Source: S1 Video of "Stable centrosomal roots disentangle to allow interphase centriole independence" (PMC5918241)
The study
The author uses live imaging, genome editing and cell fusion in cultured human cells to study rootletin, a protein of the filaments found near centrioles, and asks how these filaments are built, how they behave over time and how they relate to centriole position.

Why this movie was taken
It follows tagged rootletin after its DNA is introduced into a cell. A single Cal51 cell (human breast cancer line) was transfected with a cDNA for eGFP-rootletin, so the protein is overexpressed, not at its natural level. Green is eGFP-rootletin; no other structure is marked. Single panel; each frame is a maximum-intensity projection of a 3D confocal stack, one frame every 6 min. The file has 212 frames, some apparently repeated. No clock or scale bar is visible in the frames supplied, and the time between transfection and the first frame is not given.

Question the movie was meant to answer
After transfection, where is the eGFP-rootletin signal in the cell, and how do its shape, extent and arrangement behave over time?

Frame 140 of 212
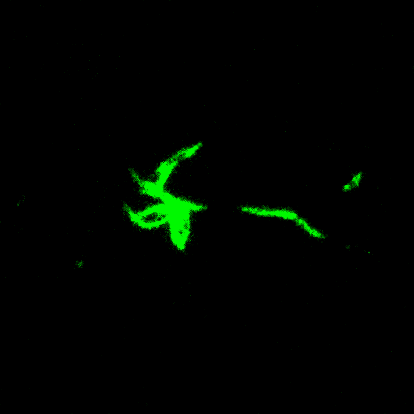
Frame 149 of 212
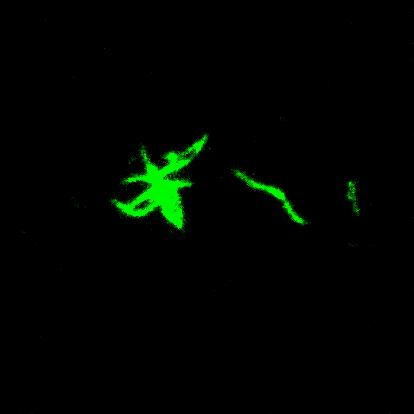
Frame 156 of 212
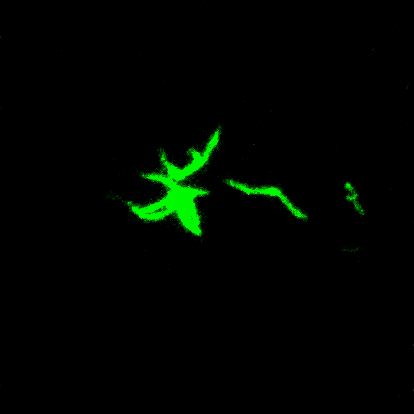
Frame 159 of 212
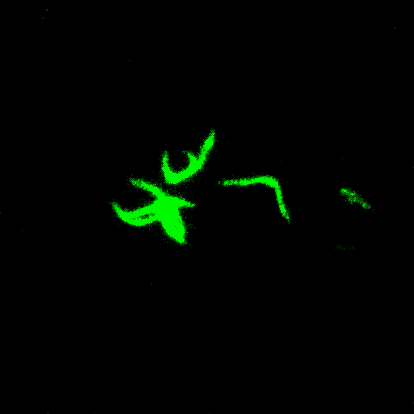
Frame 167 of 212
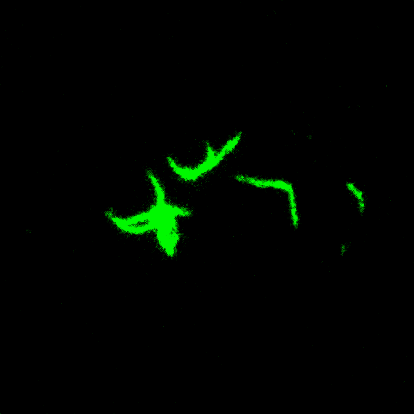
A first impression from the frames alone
Two large rootletin assemblies join for hours, separate into two recognisable pieces, then join again. Seen: the satellite base meets the core's upper arm around frames 128-133 and stays attached through strong bending. It narrows at 156, is clear of the core by 159-167, and is broadly linked again from 183-206. After release the satellite still has its arm, spur and leg, and the core still has its own upper arm. Hours of contact therefore did not merge them irreversibly. Inference: arms may interlock or entangle, as well as or instead of forming a zipped bundle. Entanglement would allow long holding, thinning to a few strands, and release with little damage. If natural roots do the same, it could explain how linked centrosomes come apart in interphase without wholesale filament disassembly. Overlap in depth could mimic some of the contact, but not easily for so long while both pieces bend.

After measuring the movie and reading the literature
Two large rootletin assemblies meet, part, meet again
In one human cell making too much of the fibre protein rootletin, two big fibre clumps look joined in flattened images for about three hours, come apart once with both shapes recognisable for two hours, then look joined again to the end; this resembles the paper's own finding that natural roots repeatedly meet and come apart.

The deciding test, whether the two pieces touch in depth, cannot be run: the movie is a clipped maximum projection and no z-stack is supplied. The one attachment test available, shared motion, did not show a clear rise when the pieces were joined, and it was weak even for two ends of one rod.

What is seen is clear but small: 1 cell, 1 pair of assemblies, 2 unions, 1 separation. Rootletin forms the roots that help hold two centrioles together. Overproduced here, it builds a many-armed core and a smaller branched satellite. The link between them is absent or faint until frame 128, saturated at 129-156, thin at 157, lost from 158, gone at 164-167, and back at 178-180 until the end. That is about 2.8 h together, about 2 h apart and at least 3.2 h together again. Both shapes are recognisable on release, though the satellite's area is about a third larger, against 8-9% for core and rod. Refolding, growth and clipping could explain that; transfer of material is neither shown nor excluded.

A chance meeting of satellite and rod gave only a weak union of one to three frames, unlike this one, and fine strands span the gap at release. Yet the pieces stay within 4-19 pixels when apart, so lying one over the other for hours is possible. I put reversible, non-fusing contact at about 55% and overlap at about 33%. Entanglement is untested: sticky sides or a few bridges would look the same.

The wider claim is already the paper's own. It reports that natural roots disentangle, and says roots remain separate through cycles of merging and splitting. In the 1 cell of S6, natural roots alternate between one piece and two, with one spell together of about 2-3 h depending on threshold; the control cell of S7 never parts in 50 frames. A 2015 study showed separated centrosomes with unconnected rootletin bundles.

What the paper leaves out is this event. It describes S1 as growth and coalescence, and Fig 2A passes from 13 h to 21 h over the separation; its arrows mark the rod. So what is new is one case: coalescence in this movie was once not permanent. I considered that end-on joins last while side contacts release. Two other joins did last in the frames sampled, but one tip contact also parted and there is a single side release, so I do not claim it. The original stack at frames 129-180 would settle contact.

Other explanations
1. Overlap in depth with no binding, about 33%. For: maximum projection; pieces already close, 6-15 px in frames 115-127 and 4-19 px in 158-176, so hours of overlap are less improbable than the first reader argued; no clear rise in co-motion. Against: the one chance meeting I could compare, satellite with rod, joined them only at 176-178, only at 177 at threshold 100, and never at 160 or more, whereas this union is near saturation for 28 frames; strands at release. One comparison event cannot exclude overlap.
2. True fusion then breakage, about 10%. For: satellite about 33% larger on release while core and rod grew 8-9%. Against: the core did not shrink and the old outline is recovered; the satellite was partly folded before, and its two dim strands fill in by 154-156, so view, growth and clipping may explain it.
3. Splice, repeat or threshold artefact, under 2%: no repeated frames; timing moves by only 1-2 frames across thresholds, apart from two single frames at threshold 60.

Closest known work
PMC5918241 (source, opened) is the nearest: same principle, repeated merging and splitting of rootletin roots; differs in being endogenous roots on centrioles, while the S1 event is overexpressed many-armed assemblies with no centriole marker.
PMC9595518 (opened, passages): same author, 2022; rootlets of two centrioles form contacts or move independently, and current models say rootlets entangle. eGFP-rootletin fibres are imaged with overexpressed cNap1, but the passages read do not describe joining and release of large fibres.
PMC4441491 (opened, passages): RPE1 centrosomes less than 2 um apart are connected by rootletin fibres, those further apart carry unconnected bundles.
PMC9597181 (opened, passages): review calling the linker an interdigitating fibrous network.
PMC7044459 and PMC11623930: abstract openings only, not opened.
Left as new: one separation and reunion of two overexpressed assemblies, inside a movie described as coalescence.

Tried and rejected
Motion coupling by patch tracking: no clear rise when joined; the positive control, two ends of one rod, gave 0.57, 0.61, 0.21 and 0.49, so the test lacks power and does not support attachment.
Area conservation as a test of exchange: satellite +33%, confounded by folding and clipping.
Intensity at the overlap: unusable, clipped maximum projection.
That Fig 2A's arrows mark this union: rejected, they mark the rod.
That long duration alone excludes overlap in depth: rejected.
That side contacts release and end joins last: not kept, 1 release only and one tip contact that also parted.

